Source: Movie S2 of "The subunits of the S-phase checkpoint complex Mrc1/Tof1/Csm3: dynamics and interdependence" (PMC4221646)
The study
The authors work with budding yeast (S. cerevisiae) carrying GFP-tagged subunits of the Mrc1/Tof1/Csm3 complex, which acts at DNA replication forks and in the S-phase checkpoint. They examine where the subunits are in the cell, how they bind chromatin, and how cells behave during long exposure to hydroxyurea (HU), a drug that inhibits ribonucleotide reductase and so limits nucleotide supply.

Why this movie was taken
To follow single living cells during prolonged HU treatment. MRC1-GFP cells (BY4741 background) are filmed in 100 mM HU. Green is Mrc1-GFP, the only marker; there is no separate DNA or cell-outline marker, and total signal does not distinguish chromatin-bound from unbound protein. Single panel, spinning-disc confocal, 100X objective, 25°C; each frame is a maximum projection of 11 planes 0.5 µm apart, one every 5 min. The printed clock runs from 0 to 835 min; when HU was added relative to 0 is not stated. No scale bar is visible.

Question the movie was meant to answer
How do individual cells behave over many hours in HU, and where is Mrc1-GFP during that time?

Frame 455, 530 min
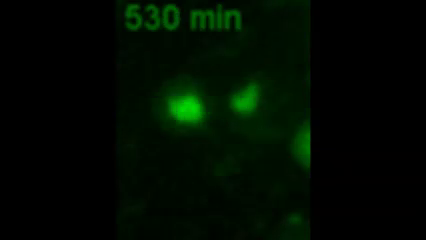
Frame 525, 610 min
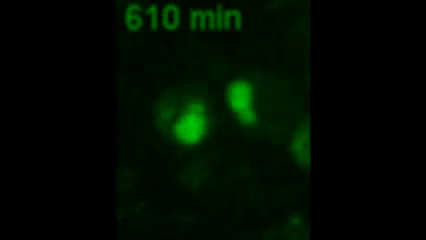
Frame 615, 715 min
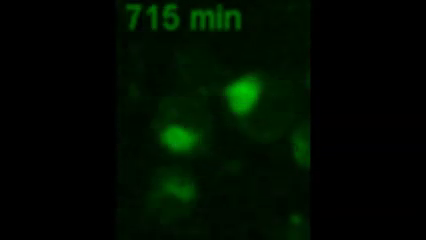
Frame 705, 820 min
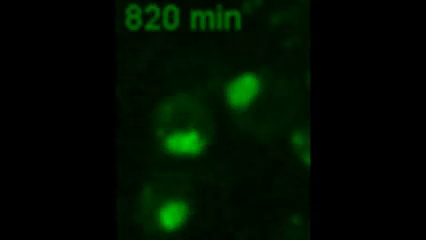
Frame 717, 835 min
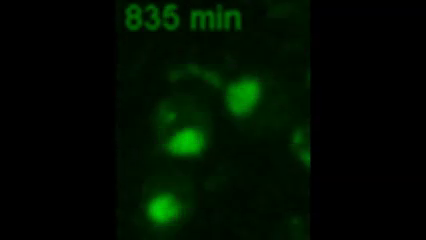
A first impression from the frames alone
An undivided nucleus repeatedly sends a thin Mrc1-containing extension into the probable bud and finally makes a long curved band. Seen: the main nucleus stays compact in the mother. A thin streak in the adjacent faint lobe appears, shrinks and returns from 735 min, with clear examples at 740 and 785. By 835 it is a curved, slightly beaded band longer than the nucleus is wide. At 740 a dark gap appears to separate streak and nucleus, so continuity is not certain in every frame. Known: nuclear-envelope extensions can cross the neck in cells held before anaphase. Inference: microtubule pulling or envelope expansion during G2/M-like arrest may draw nucleoplasm, with soluble Mrc1 and possibly no chromatin, into the bud. A bud-cytoplasm sliver beside a vacuole, or a nuclear-ER or mitochondrial structure with autofluorescence, is the main alternative.

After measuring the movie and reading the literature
Nucleus sends a thin arm into the bud
In a drug that slows DNA copying, one filmed yeast cell repeatedly pushes a thin arm, probably of its undivided nucleus, into its bud, and seven nuclei in a second movie with a different tagged protein do much the same, six of them before a larger part of the nucleus enters the bud.

No DNA, envelope, neck, microtubule or untagged control exists for this movie, so what the band is made of and what moves it are untested.

The band itself is real, in one cell. A streak detector finds it at 0 of 23 timepoints from 600 to 710 min and 15 of 25 from 715 to 835. It reaches 43 px at 745, nothing at 750, 59 at 795, nothing at 805 and 59 at 835, beside a nucleus about 36 by 27 px. At 835 its brighter part is 48-64 grey over a background near 14, while the mirrored path drops to 16-18. Twelve of 15 positives touch the nucleus; three do not. The lobe it enters brightens slightly beforehand, as a growing bud would.

The best reading is a nuclear arm through the neck (about 82%). The strongest support comes from other cells: in Rad53-GFP cells in HU, I followed seven nuclei by eye. All seven sent a knob, stalk or arm toward a bud, clearly thin and long in five. A larger nuclear mass followed in six of seven, and three of seven were seen to become two masses. The seventh kept a kinked, beaded band until the movie ended and most resembles the Mrc1 cell, which was also cut off. The cells were chosen because they were visible, so these are not frequencies.

Several results cut the other way. In the Mrc1 movie only 1 of 3 bud-directed events made a long band; the same cell's first division showed only a beak. The main nucleus did not measurably lose signal. At 790 the structure was a separate blob, so an autofluorescent tubule in this cell remains possible (about 9%). The one usable untreated cell had a brief neck protrusion, too little to tie long arms to HU.

The first reader's 'repeated extension' holds. Microtubule pulling and envelope growth remain untested. 'Possibly no chromatin' is not supported: the paper's Fig. 5D shows, in a fixed HU cell, a DNA mass at the neck with a faint streak toward the other body, counted simply as G2/M. The text reports slow cycling, not this movement. Fig. S2C could not be displayed.

Neck-crossing nuclear bars and hooks are known from metaphase arrests (PMC9375157). What is left as new is modest: the live sequence during prolonged HU, seen with two tagged proteins.

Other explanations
R1. Mitochondrion or other autofluorescent tubule, about 9%. For: detached in 3 of 15 positive frames; bright cytoplasmic dots occur in the neighbouring cell. Against: it starts at the nucleus, and in 6 of 7 Rad53 nuclei a larger nuclear mass later follows the arm. Those are other cells with another tag, so R1 stands for the Mrc1 cell; no untagged control.
R2. Bud cytoplasm squeezed by a vacuole, about 4%. Against: band 48-64 grey, mother cytoplasm 21-30; it vanishes between frames. A vacuole may still shape the arm: dark interior beside it in checks.
R3. ER holding tagged protein, about 2%. Not excluded without a marker.
R4. Ordinary anaphase bridge, about 2%. Against: no second nuclear mass in the bud from 735 to 835.
R5. Video, drift or focus artefact, under 1% for existence: 0 of 23 earlier timepoints positive. Focus can still change apparent length and gaps.
Cause (microtubules versus envelope growth): cannot tell.

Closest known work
Nearest opened: PMC9375157 (passages and a section). Metaphase arrests with microtubules present give an rDNA bar or hook that crosses the neck and bends around vacuoles in the second body. Same: thin, sometimes hooked arm crossing the neck. Differs: genetic metaphase arrest with DNA, envelope and vacuole markers. Left as new: live recurrence during prolonged HU, with later nuclear entry.
PMC5365125 (opened, passages): Cdc20 depletion; envelope spans the neck and chromatin moves between mother and bud every 5-15 min, including masses with a far-reaching extension. It contrasts this with HU arrest.
PMC10298490 (opened, passages): review of flares and long nucleolar protrusions across the neck, with vacuoles seeming to pull the tip.
PMC2577889 (abstract opening only): partially elongated spindles of ask1-3 in HU.
PMC8976814 (abstract opening only): the HU checkpoint prevents premature spindle extension.
Dotiwala 2007 is cited in PMC9375157 for the bow-tie nucleus; not opened. Nine searches found no live report in cells escaping prolonged HU.

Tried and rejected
A fixed low-threshold mask picked up noise and the neighbouring cell before 715 min, and was replaced. Nuclear loss when the band is large: not found. Automatic Rad53 band segmentation gave a mask in only 11 of 22 timepoints, some of them tiny, so Rad53 counts are by eye and unblinded. 'Specific to Mrc1': rejected. 'Specific to HU': not established. 'Needed before every HU division': rejected, since this cell's own first division showed only a beak. 'DNA-free': not testable; Fig. 5D leans against. Fig. S2C image: two failed attempts.

